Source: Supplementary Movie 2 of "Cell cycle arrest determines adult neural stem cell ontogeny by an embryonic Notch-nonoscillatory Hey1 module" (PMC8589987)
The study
The authors compare slowly and rapidly dividing neural stem-progenitor cells (NPCs) of the embryonic mouse brain, asking how cell cycle speed relates to Notch signalling and its effector genes of the Hes/Hey family, and how adult neural stem cells arise.

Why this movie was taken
It follows activity of the Hey1 promoter in live cultured mouse NPCs; a companion movie does the same for the Hes5 promoter. The cells were electroporated with a reporter in which the Hey1 promoter drives a nuclear-targeted, short-lived (ubiquitin-tagged) firefly luciferase with the Hey1 3'UTR, plus vectors for NICD1 (active Notch1) and mCherry (marks transfected cells). Luciferin is in the medium. The picture is greyscale bioluminescence: brighter means more luciferase. mCherry is not displayed. One field, labelled pHey1; a yellow-framed box at top left seems to be an enlarged view of one cell, but the paper does not explain it. Frame interval, duration and scale are not given.

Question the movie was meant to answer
How does Hey1 promoter activity in individual NPCs behave over time?

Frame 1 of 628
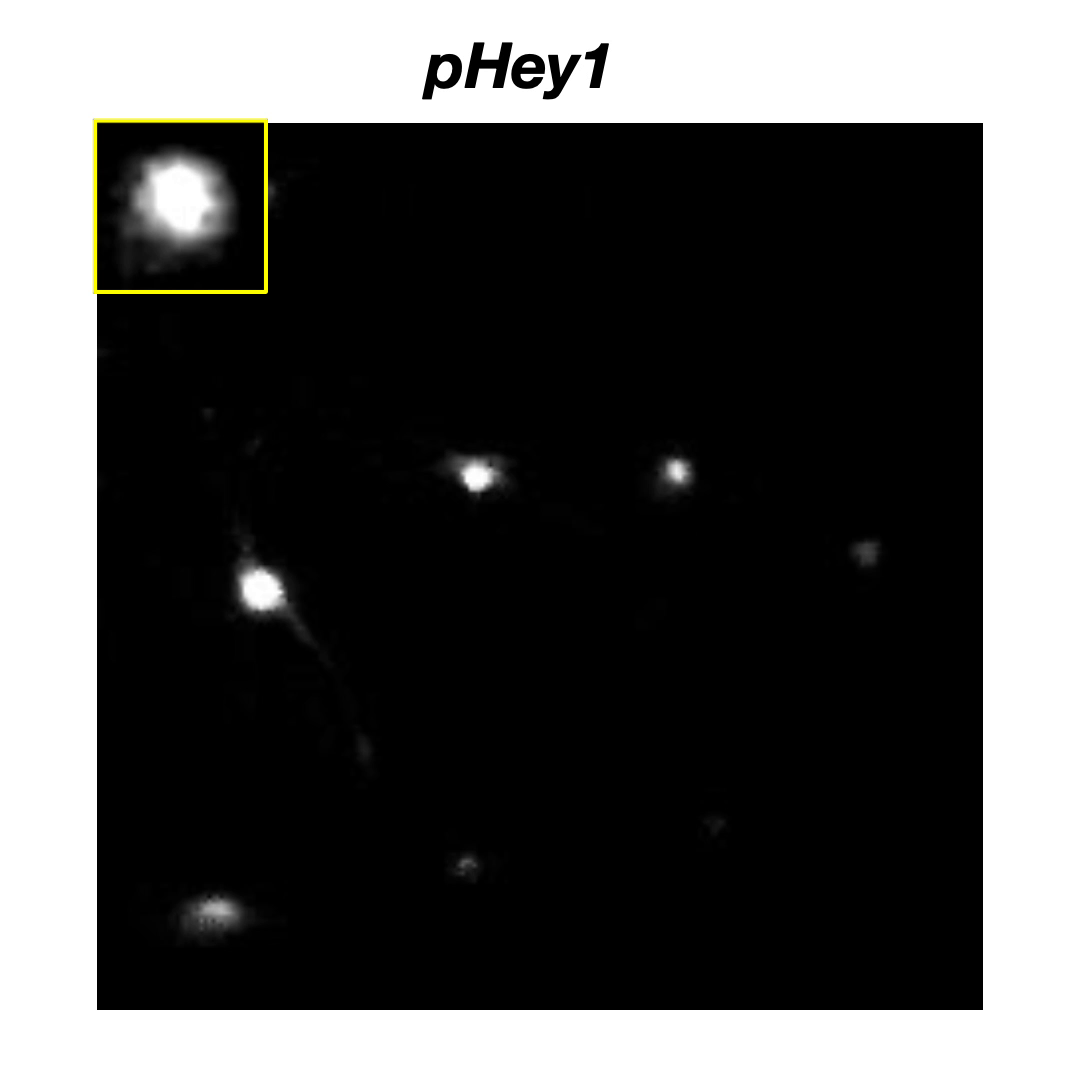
These neural stem-progenitor cells are reading out Notch signalling at one target gene, Hey1. Normally a ligand on a neighbouring cell triggers cleavage of Notch, and the freed intracellular domain enters the nucleus and joins RBPJ to switch on Hes/Hey genes, whose repressor proteins block neuronal differentiation. Here the transfected NICD1 bypasses the ligand, so differences over time should depend less on contact with neighbours and more on how the promoter responds. Hes1 and Hes5 are known to oscillate in progenitors, over about 2 to 3 hours, because their proteins repress their own genes. The movie asks whether Hey1 pulses like this or holds steady. The luciferase is degraded quickly, so its light should follow recent expression rather than accumulate.

At the start, Hey1 reporter output is already very uneven: two cells glow strongly, a few are intermediate and others are barely detectable. That may reflect real differences in promoter activity, but unequal plasmid uptake could produce it too, and one frame cannot show dynamics. The brightest cell has a rounded soma with a long thin process ending in a slight swelling, and a fainter one opposite, a bipolar, progenitor-like form. Its faintly lit process suggests that some luciferase remains outside the nucleus. Its soma looks saturated, which could hide modest fluctuations.

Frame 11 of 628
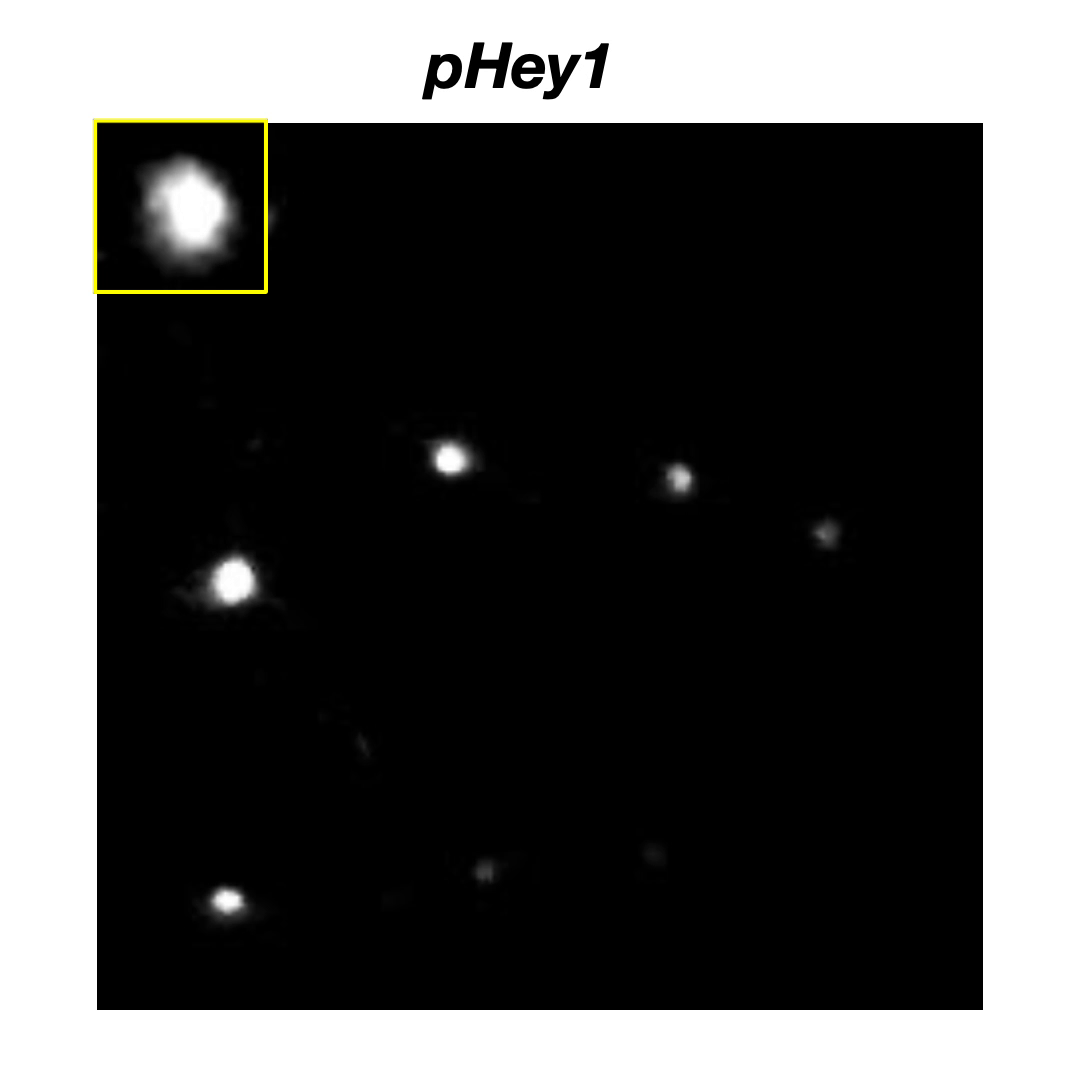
The progenitors keep their Hey1 reporter output while they move and change shape. The same cells stay bright, intermediate or dim, and none switches on or off. This fits sustained promoter activity, but without a known frame interval the stretch may be too short to reveal a 2 to 3 hour cycle, and clipping still hides small changes in the brightest cell.

The cells shift in different directions, so they are probably migrating rather than drifting with the stage. The brightest soma moves away from its long process, whose shaft fades while the swelling at its end stays almost in place, and a short extension appears on the soma's other side. The process may be thinning or losing luciferase rather than retracting, since its tip has not been pulled in.

The cell nearest the lower-left corner goes from broad and diffuse to compact and brighter. Rounding up or a focus change would concentrate its light, so this need not mean higher Hey1 transcription.

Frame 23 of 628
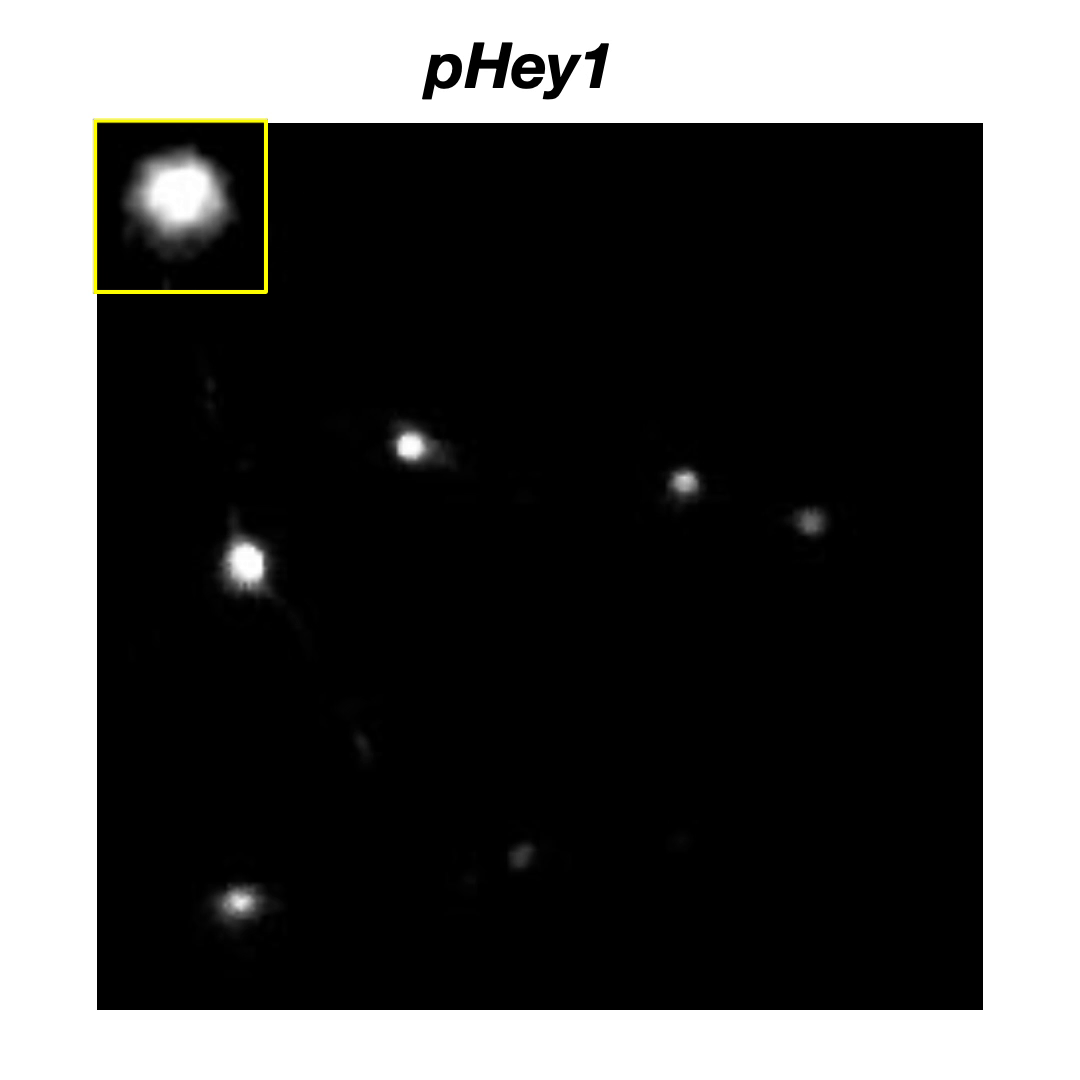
The progenitors keep Hey1 on while moving their cell bodies. The second-brightest cell barely moves at first, then its soma advances steadily toward the brightest cell's side of the field, leaving a dim tapering tail. Because the reporter is nuclear-targeted, the compact bright spot is probably mainly the nucleus, pulled forward ahead of trailing cytoplasm. Its smaller bright area could reflect this reshaping as much as lower expression.

The brightest cell's long process is visible again as a faint line running from the soma toward the stationary swelling, and the opposite extension now reaches farther. This corrects any impression that the process was being lost: the soma seems to be moving along a persistent bipolar axis. Its saturated core shrinks by nearly a third, so its output may be easing, although luciferase spreading into the processes or a focus change could also thin it.

The cell nearest the lower-left corner turns dimmer and more diffuse, mostly at the end of the interval, partly reversing its earlier compaction. Spreading or defocus could explain this, though a real dip in Hey1 expression remains possible. The other cells keep their brightness ranking, with no shared pulse.

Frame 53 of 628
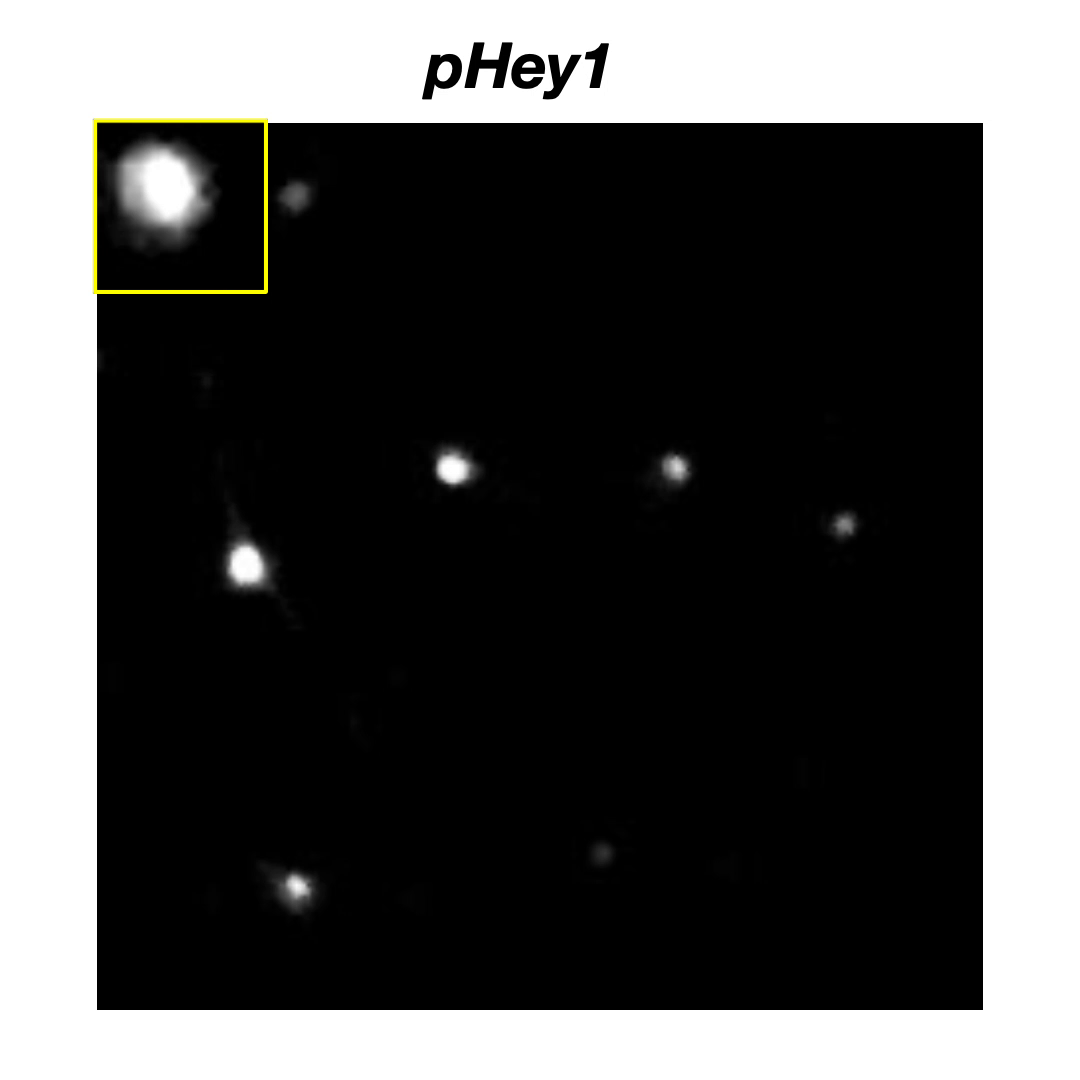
The progenitors sustain their Hey1 output while their cell bodies move back and forth. The second-brightest cell has reversed: its soma now advances into the dim tail, which shortens and is absorbed by the end. So I was wrong to call that tail trailing cytoplasm; it was a process the nucleus could move back into. The dimmer of the two neighbouring cells on the far side also drifts toward its partner, then moves quickly away, while the faint cell at the bottom migrates steadily in one direction.

The brightest soma has paused. The swelling on its old process fades almost completely as the opposite process stays lit near the soma, probably because cytoplasm and luciferase shift between them.

The cell nearest the lower-left corner spreads and dims, then compacts and brightens again. The coupling to shape favours rounding or focus changes over a Hey1 pulse, though it does not exclude one. A dim cell emerging from behind the inset has probably migrated into view rather than switched on.

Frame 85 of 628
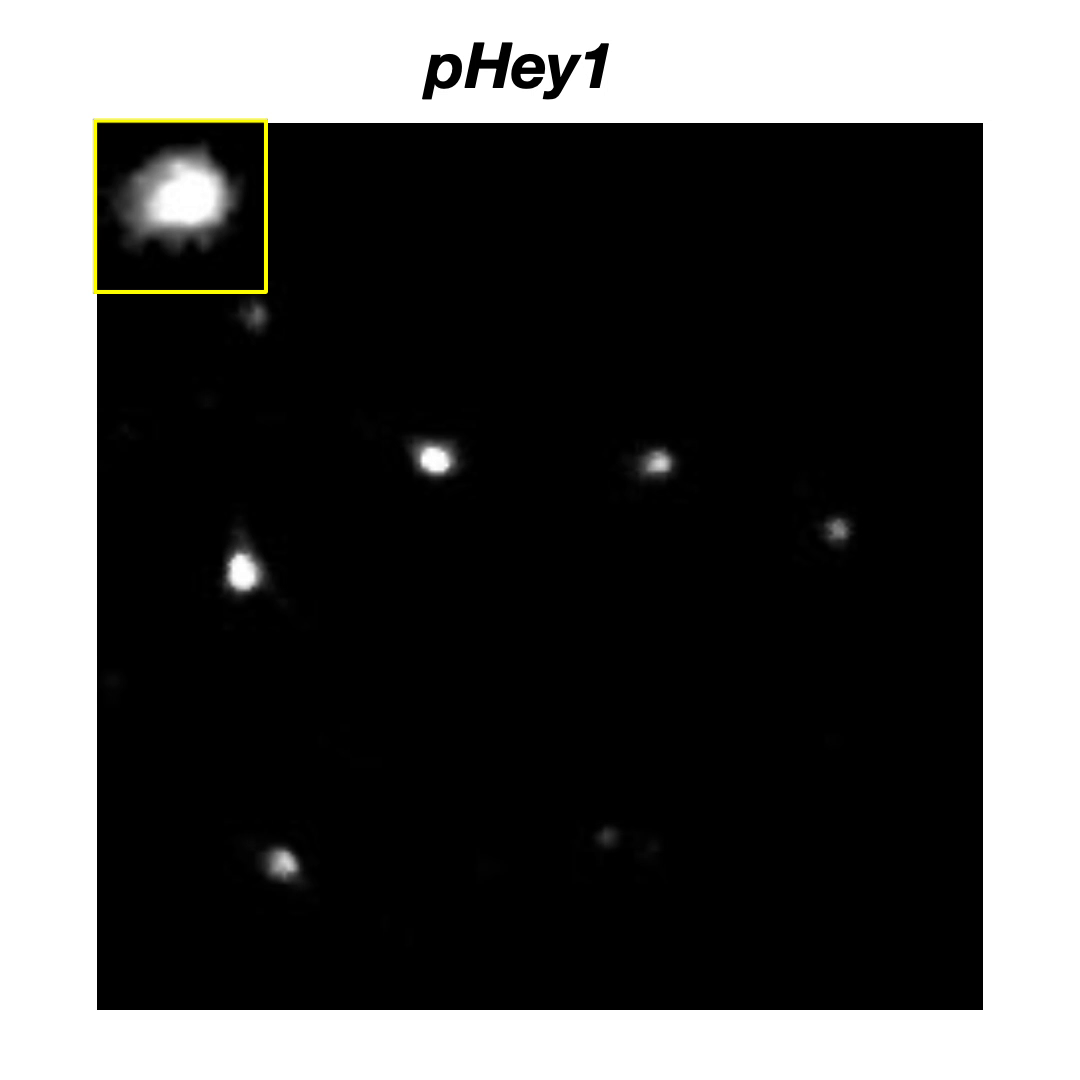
The progenitors keep Hey1 on through another stretch of movement, with no cell switching off and no shared pulse. The brightest cell's output is probably easing: its saturated core shrinks by over a third and its total light falls by about a fifth, a minimum because clipping hides the peak, while its soma shifts only slightly. Focus could contribute, but the second-brightest and nearer neighbouring cells do not fall with it.

The dim cell beside the inset is informative: it slips behind the inset and, shortly afterwards, a similarly dim cell emerges from the adjoining edge, on the brightest cell's side. This is probably one cell crossing behind the inset's corner, which supports migration over promoter activation as the reason it first appeared.

The second-brightest cell and the nearer of the two cells beyond it creep the same way, while the farther one moves outward and then returns. Such differing paths argue against stage drift as the whole explanation.

The cell nearest the lower-left corner again spreads and dims, then compacts, but ends about a tenth dimmer than it began. Shape or focus explains the brief dip well; a modest fall in Hey1 expression could contribute to the remainder.

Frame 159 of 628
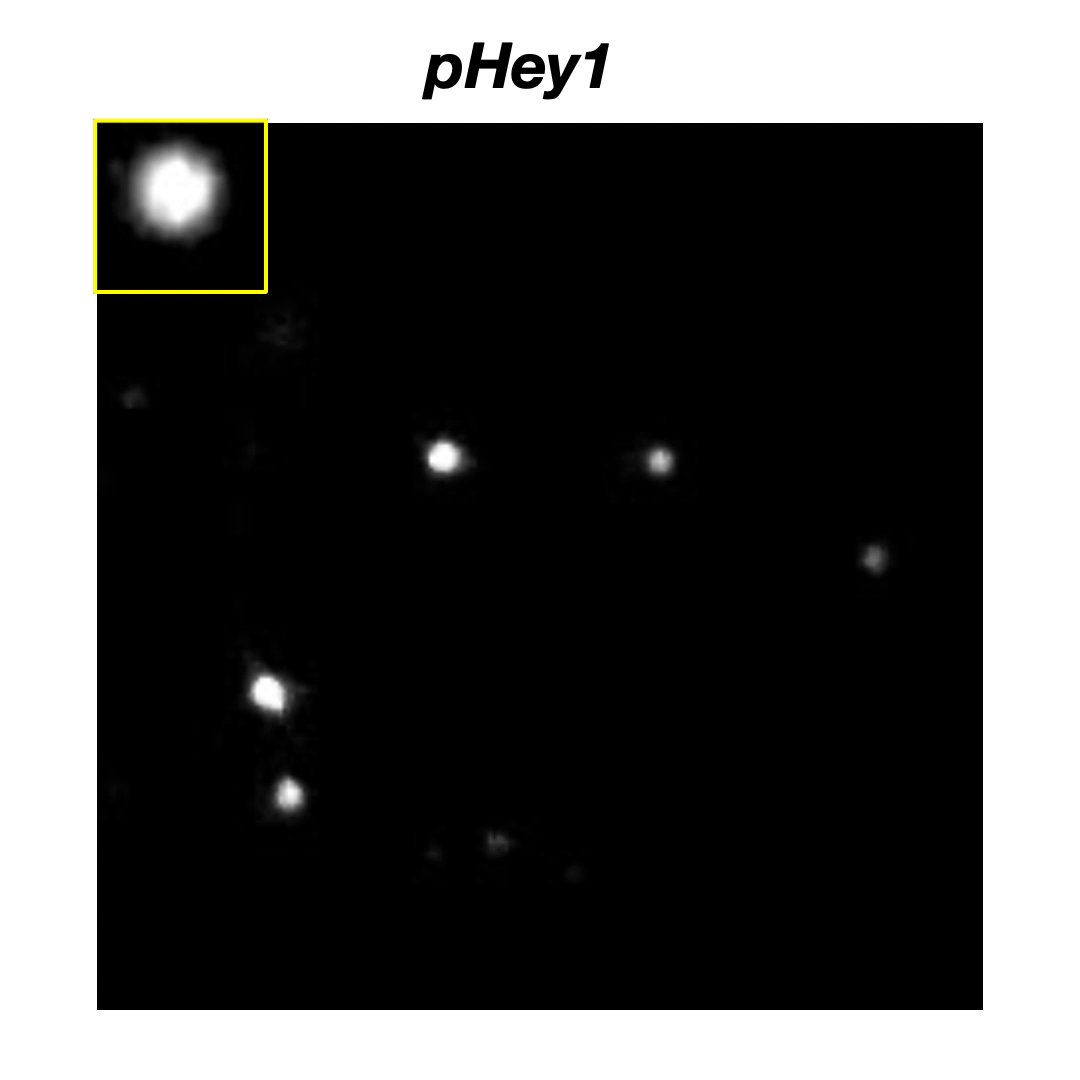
The progenitors keep Hey1 on, and the brightest cell now shows a saltatory pattern of movement. Its soma first stays nearly still, with a taper behind it and a thin process on the opposite side, then makes a rapid jump along that opposite side before slowing. This resembles nucleokinesis, in which a process extends and cytoskeletal motors then pull the nucleus and soma after it. Its light recovers slightly during the jump, so motility does not visibly require Hey1 to fall.

The outermost cell changes more. Its total light rises by about half as it moves toward its neighbour, holds for much of the interval, then returns near its starting level as it moves away. Its size changes too little to explain this, so a transient rise in Hey1 expression is plausible, although focus may vary with position.

The cell nearest the lower-left corner migrates toward the brightest cell and gains about a quarter in total light, largely before it compacts. That makes renewed expression more likely than mere rounding.

The dim cell below the inset has one brief dip, recovers, then becomes diffuse and almost undetectable late on; spreading, focus or lower expression could each explain this. Another dim cell enters at the field's edge, probably by migration. No division is seen.

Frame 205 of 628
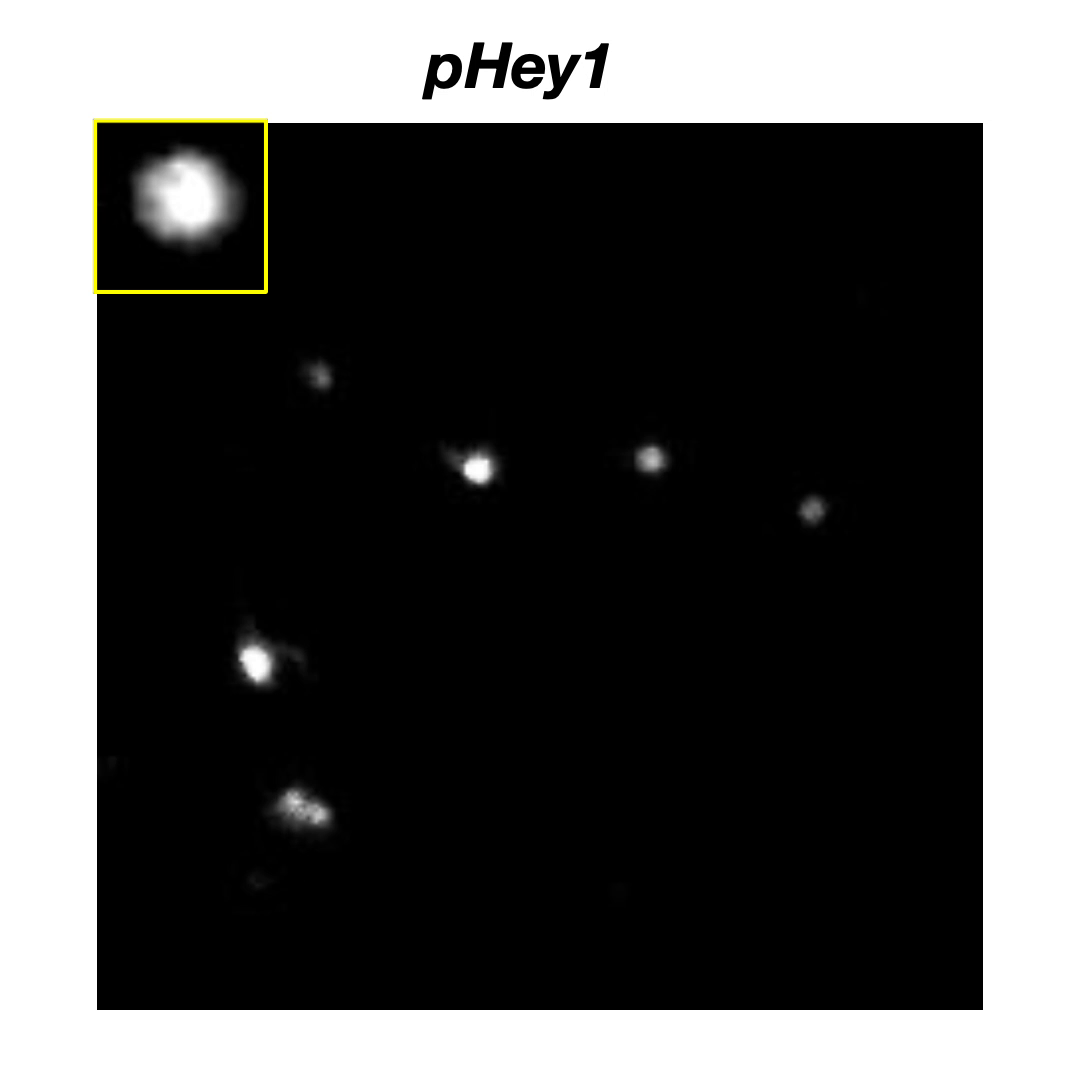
The most informative event is a meeting between progenitors. Two faint cells converge on the cell nearest the lower-left corner and briefly overlap each other; one settles beside it, while a very faint one leaves on another side. The newcomer brightens gradually after arrival, its peak more than doubling, while its partner loses about a quarter of its light, leaving two adjoining bodies of similar brightness. The pair could be mistaken for daughters, but they came together rather than dividing. Contact might add ligand-driven Notch signalling in the newcomer. NICD1 already bypasses the ligand, however, and focus, compaction or overlapping light could contribute.

The dim cell below the inset gradually becomes compact and visible again as it moves toward the second-brightest cell. Its earlier fading was therefore reversible; one dip and recovery does not establish a Hey1 oscillation.

The brightest soma moves away from the meeting pair, carrying a taper and a side process. The second-brightest leaves a short tail behind as it advances, and its saturated core shrinks late, the first hint that its output is falling. The two cells beyond keep their output as they draw closer, so Hey1 still looks mainly sustained, without synchronous pulsing.

